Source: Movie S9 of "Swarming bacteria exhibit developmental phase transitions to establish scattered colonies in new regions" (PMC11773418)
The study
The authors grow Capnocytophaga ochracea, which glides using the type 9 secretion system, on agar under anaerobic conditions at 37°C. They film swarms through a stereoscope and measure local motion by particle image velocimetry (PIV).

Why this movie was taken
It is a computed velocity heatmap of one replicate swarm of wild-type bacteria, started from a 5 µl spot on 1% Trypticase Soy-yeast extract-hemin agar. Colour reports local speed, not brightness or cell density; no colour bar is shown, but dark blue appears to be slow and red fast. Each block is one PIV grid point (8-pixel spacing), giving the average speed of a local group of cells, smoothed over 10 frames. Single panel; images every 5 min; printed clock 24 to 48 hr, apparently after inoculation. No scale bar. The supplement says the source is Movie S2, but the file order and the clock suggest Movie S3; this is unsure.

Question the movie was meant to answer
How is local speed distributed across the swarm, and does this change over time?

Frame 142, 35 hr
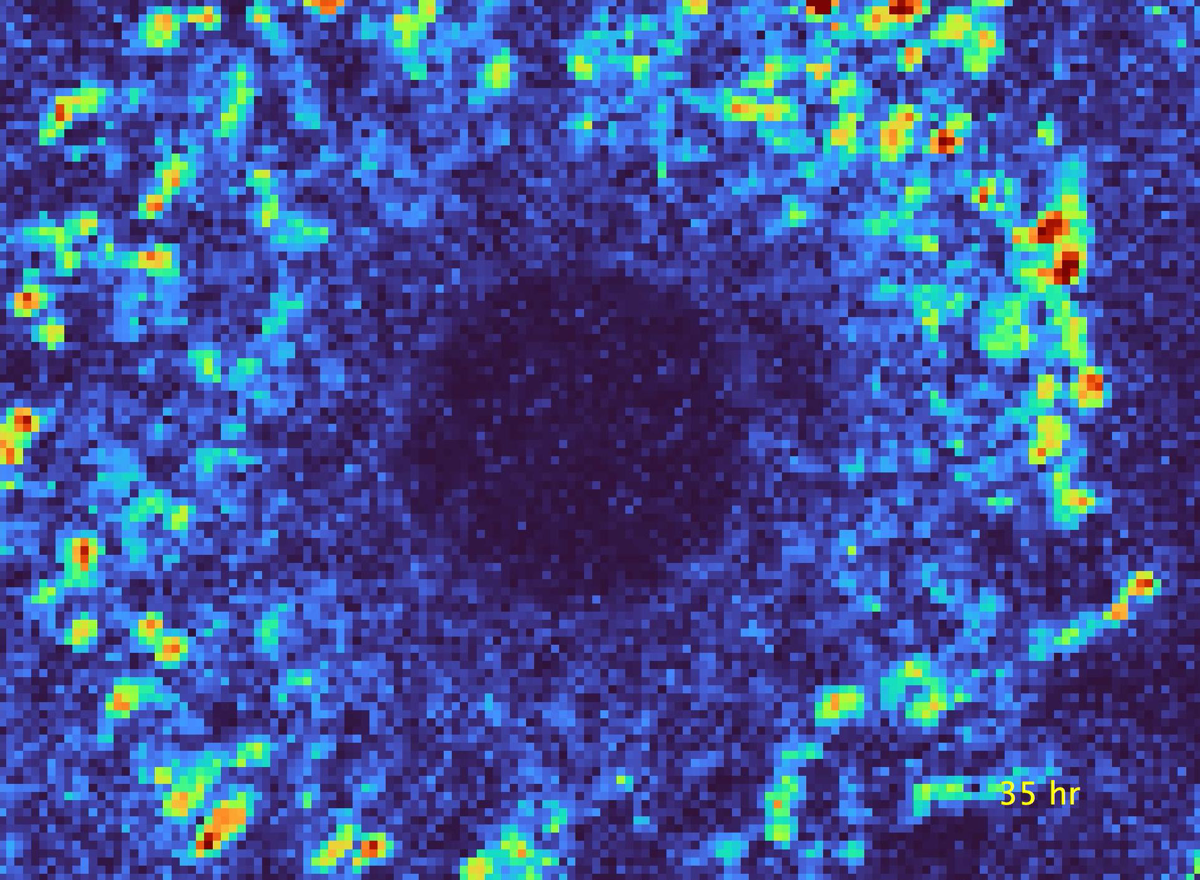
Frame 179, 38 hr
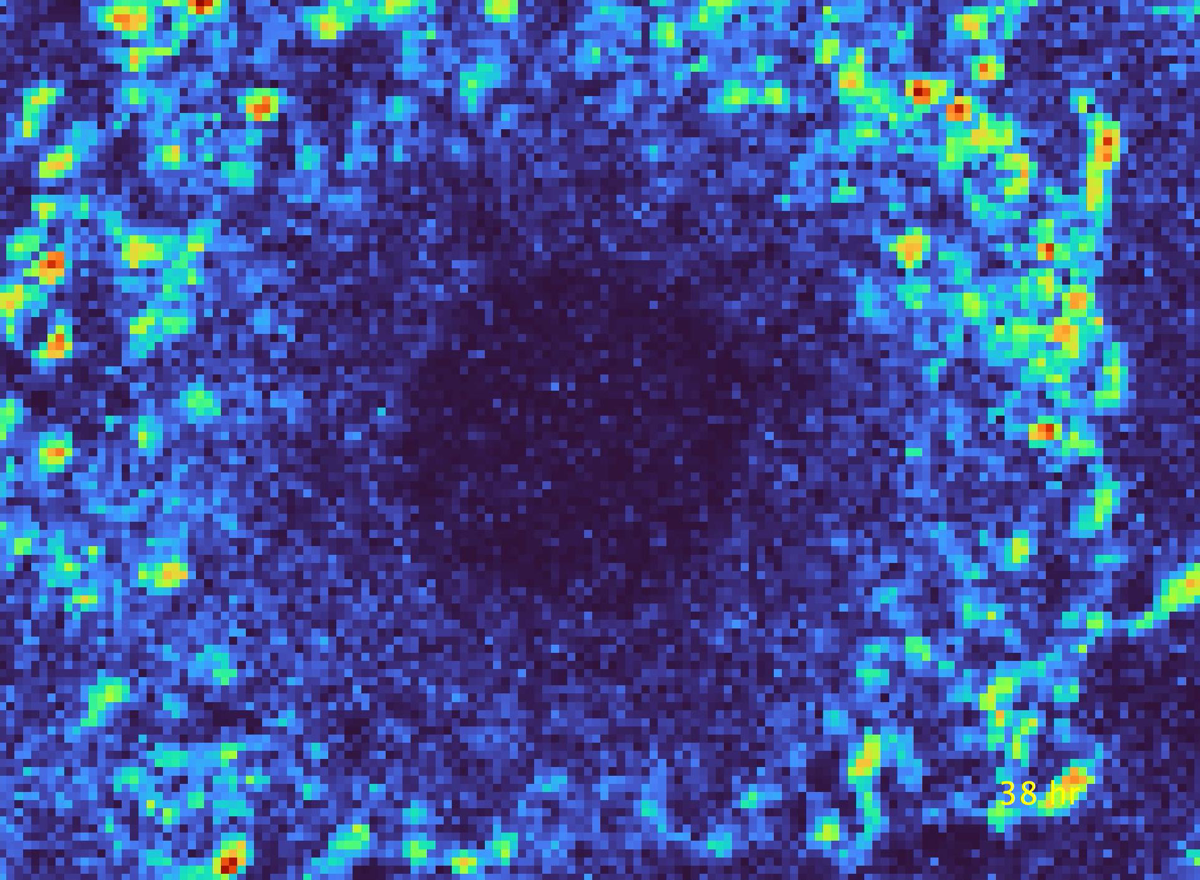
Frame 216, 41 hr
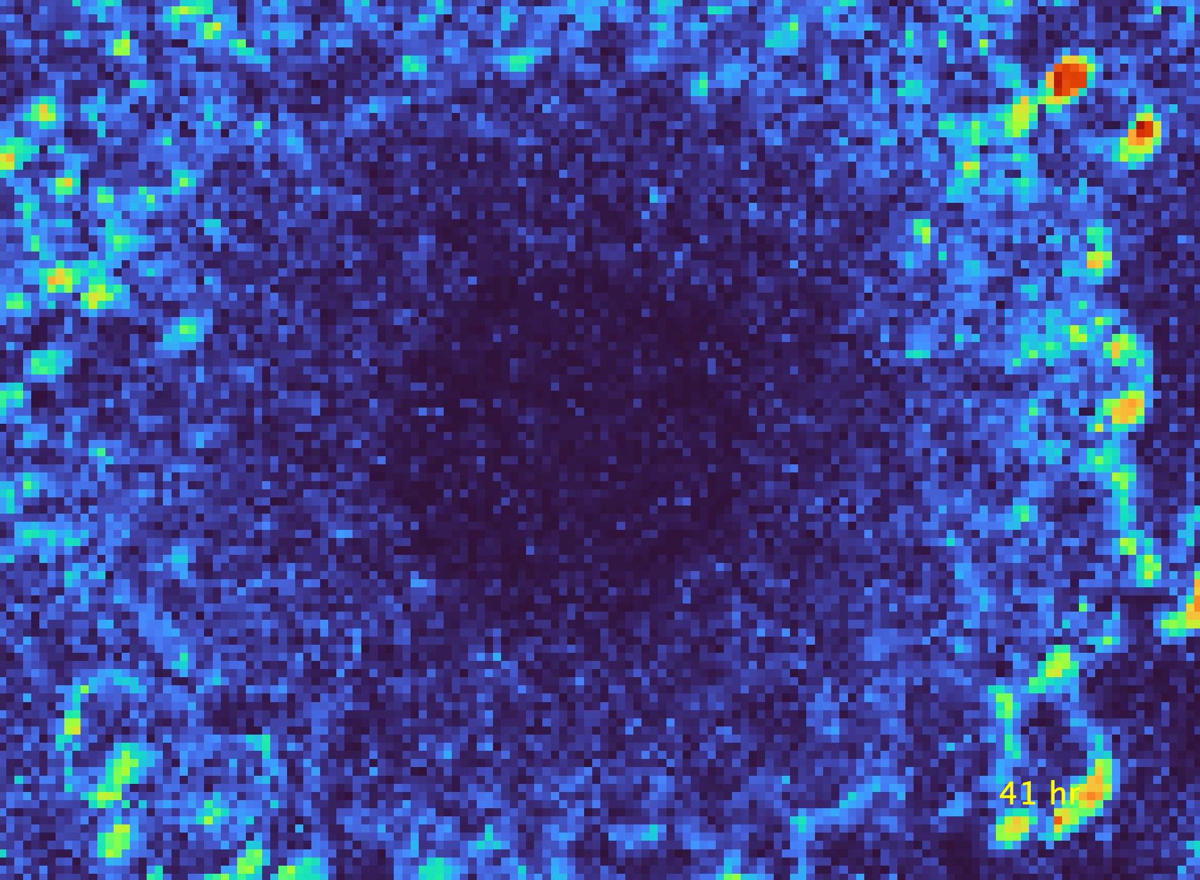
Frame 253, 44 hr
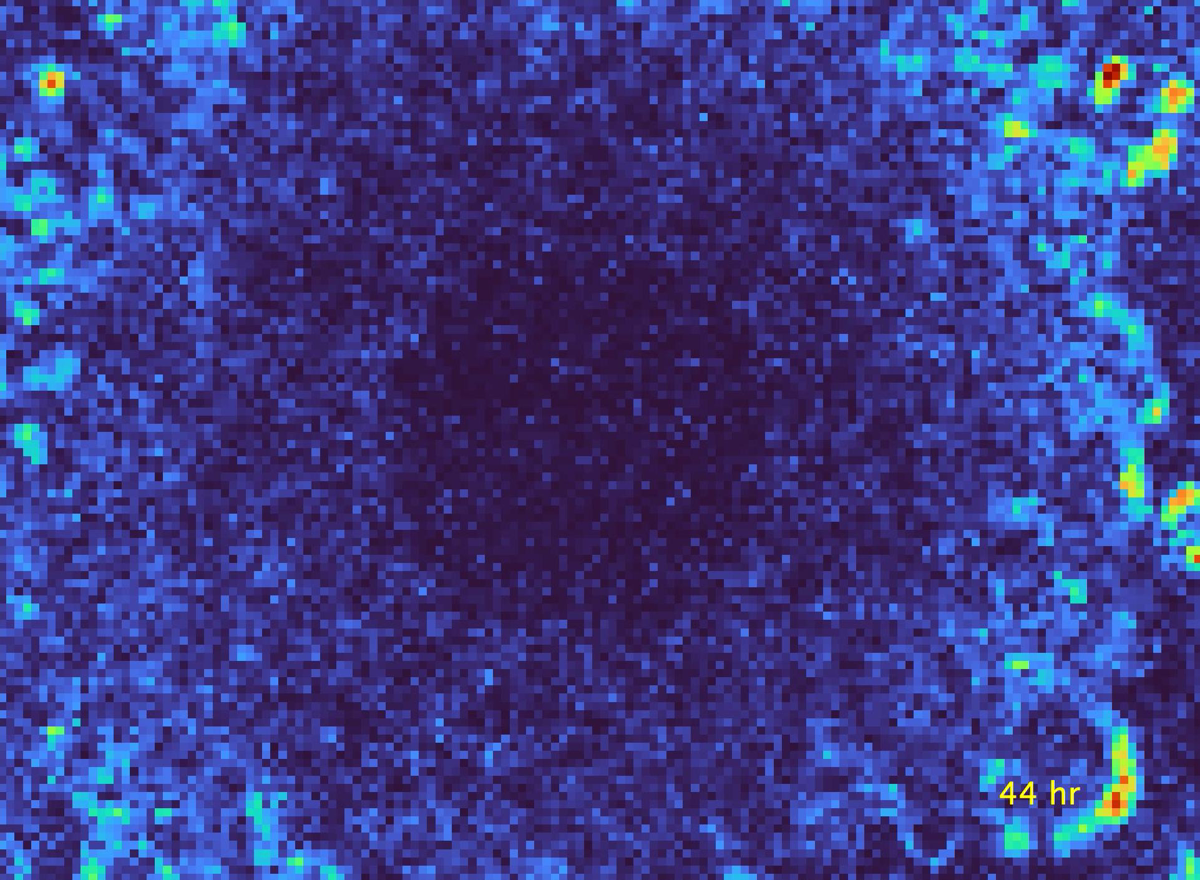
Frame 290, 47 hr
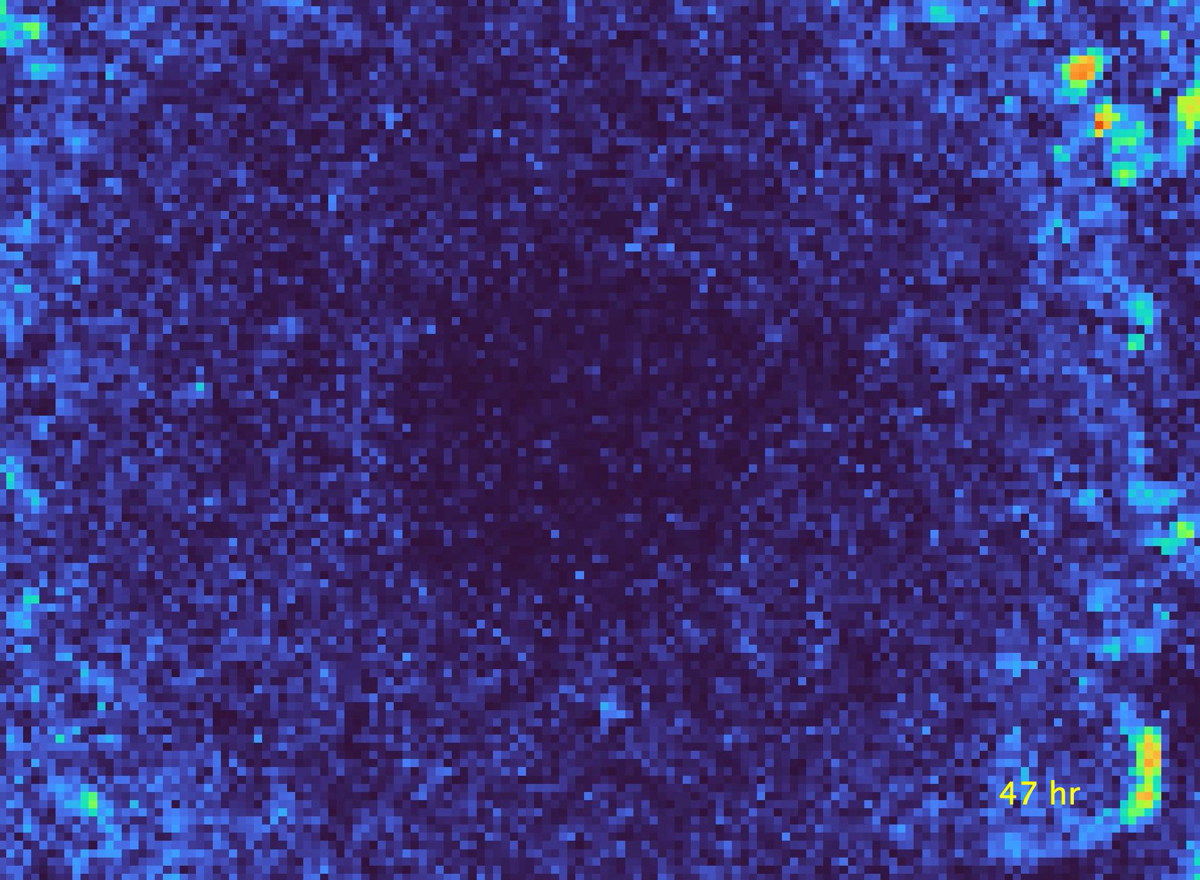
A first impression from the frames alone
Very fast spot that barely changes place for hours. Seen: one of the paired spots stays near the top of the speed scale from about 39 to 42 hr but shifts by only a few PIV blocks. This outlasts the 10-frame smoothing several-fold, while its partner moves slowly outward. Inference: cells gliding steadily outward at that speed should carry the spot away, so motion here may circulate, run along the rim, or be renewed by cells passing through a fixed place. The notes call these spots the sides of a widening loop, which does not explain high speed with so little displacement. C. gingivalis is reported to form circling groups, so rotation is plausible, but a speed map has no direction. Repeated PIV mismatches at a bright edge are a serious alternative.

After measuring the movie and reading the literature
Bright "fixed" spot is a slowly advancing front
A spot that looked very fast yet hardly moved is the edge of one growing ring of gliding bacteria, and the few grid squares it shifts in three hours roughly fit its measured speed.

The finding concerns one spot in one movie. It is real: near the top of the speed scale for about 30 frames, trackable for 53. The puzzle was that so fast a spot barely moved.

The puzzle comes from reading the colour as a large speed. Methods put the fastest patterns at about 0.5 pixel per 5-min frame, on a grid spaced 8 pixels. A front at that speed needs over an hour to cross one block. At the measured 0.644 px/frame, 40 frames give about 26 px, or 3.3 blocks; the heatmap centroid moved 3.3 blocks between frames 185 and 225.

The raw swarm shows the cause. Under the spot a faint blob appears near frame 185 and opens into a circle; the spot is its upper-left arc and the partner lies on the opposite side. The arc moves along its normal with 0.39 px scatter. Independent flow points the same way at 0.45-0.64 px/frame, summing to about 8% less than the arc's path. The published overlay arrows are normal to the arc and outward. Radial flow exceeds tangential in all seven frames tested, with order 0.75-0.99. This meets the reader's own refutation test: outward vectors that match the edge's displacement. Rotation in place and random mismatch are disfavoured as the source of the signal.

Two limits remain. Correlation scores are not available, and motion of cells along a smooth arc, or faster than 5 min, is untested. So I show an advancing bright front, not how single cells move in it. The mechanism was checked for this spot (1 of 1). Long-lived hot spots are common (18 tracks in S9, 7 in replicate S7), but their causes were not tested, and many S9 tracks drift faster than the nominal limit, probably from merging spots.

The paper already reports outward "firework" rings and waves (Fig 3; text). The nearest other opened work is PMC10434198, where C. gingivalis circles spawn new circles. Nothing biological is left as new.

One caution for anyone following the proposed check: S12's arrows appear mirrored vertically. At this spot their axes agree with measured flow only after reversing v (0.926 against -0.848; 29 points), and over the field likewise (0.534 against -0.086; 2194 points). As drawn, they would falsely suggest motion along the rim. The same reversal would weaken the outward bias in divergence, as in Fig S8, but whether the published statistics used reversed vectors is unknown.

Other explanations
1. Circulation in place: against, because flow is outward and coherent and the edge itself moves. Partly for: a small tangential part, 0.17 against 0.43 radial at frame 188. Motion along a smooth arc is poorly measured, and 5-min frames cannot show fast circling. As the cause of the measured speed: 2%.
2. PIV mismatch at a bright edge: against, because an independent flow method and a kymograph agree with the overlay. The PIV correlation scores are not available. 1-2%.
3. Cells passing through a fixed place, or along the rim: against, because the arc advances along its normal. 1%.
4. Smoothing: the 64-px window (about 8 blocks) and 10-frame fit broaden the spot and help it look fixed; a contributor, not the cause.
5. S12 quiver taken as drawn would suggest down-left, near-rim motion. Its vertical component appears mirrored: arrow axes against my flow give cos2 -0.848 as drawn and +0.926 with v reversed at the spot (29 points), and -0.086 against +0.534 over the field (2194 points); S6 arrows point up-left at the same place.

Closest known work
Nearest: PMC11773418 (source, opened): the same expanding ring fronts with radial vectors (Fig 3A); only this particular spot is not singled out, so nothing biological is left as new.
PMC10434198 (opened for passages): C. gingivalis swarms in circles, new circles propagating from the edge of an initial one, vortexing about 20 um/min, linear advance calculated at 6.36 um/min. Same: circles that propagate. Differs: species, and vortexing that 5-min images here cannot show.
Nakane 2021 on Flavobacterium vortices: seen only as a reference in a check, not opened. PMC10397335 on PIV versus true agent motion: seen in search only, not opened.

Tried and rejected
Brute-force registration of heatmap to raw preferred 7.6 px spacing and a 48/32 px offset; I used the Methods grid (7.82 px, 31 px). The partner's automatic ridge before about frame 203 locked on to static background (slope -0.339 px/frame) and was rejected, so its early advance is unmeasured. Against a simple speed-equals-drift rule: other long hot spots in S9 drift at a median 1.0 px/frame (IQR 0.84-1.26, some 1.5-1.8), above the nominal 0.5 limit. Jumps between merging spots and colour clipping probably inflate this, but I did not prove it, so these tracks show only that long-lived hot spots are common. The first tracker run failed on a library error. Scale bars are too coarse for a reliable micron conversion, so I compare in pixels. Possible link of the mirrored quiver to Fig S8: with my flow, seven time points pooled, diverging:converging is 5469:4002; with v reversed, 4552:4423. It does not reproduce the slight converging excess of S8 and I did not see the authors' arrays, so no error in S8 is claimed.

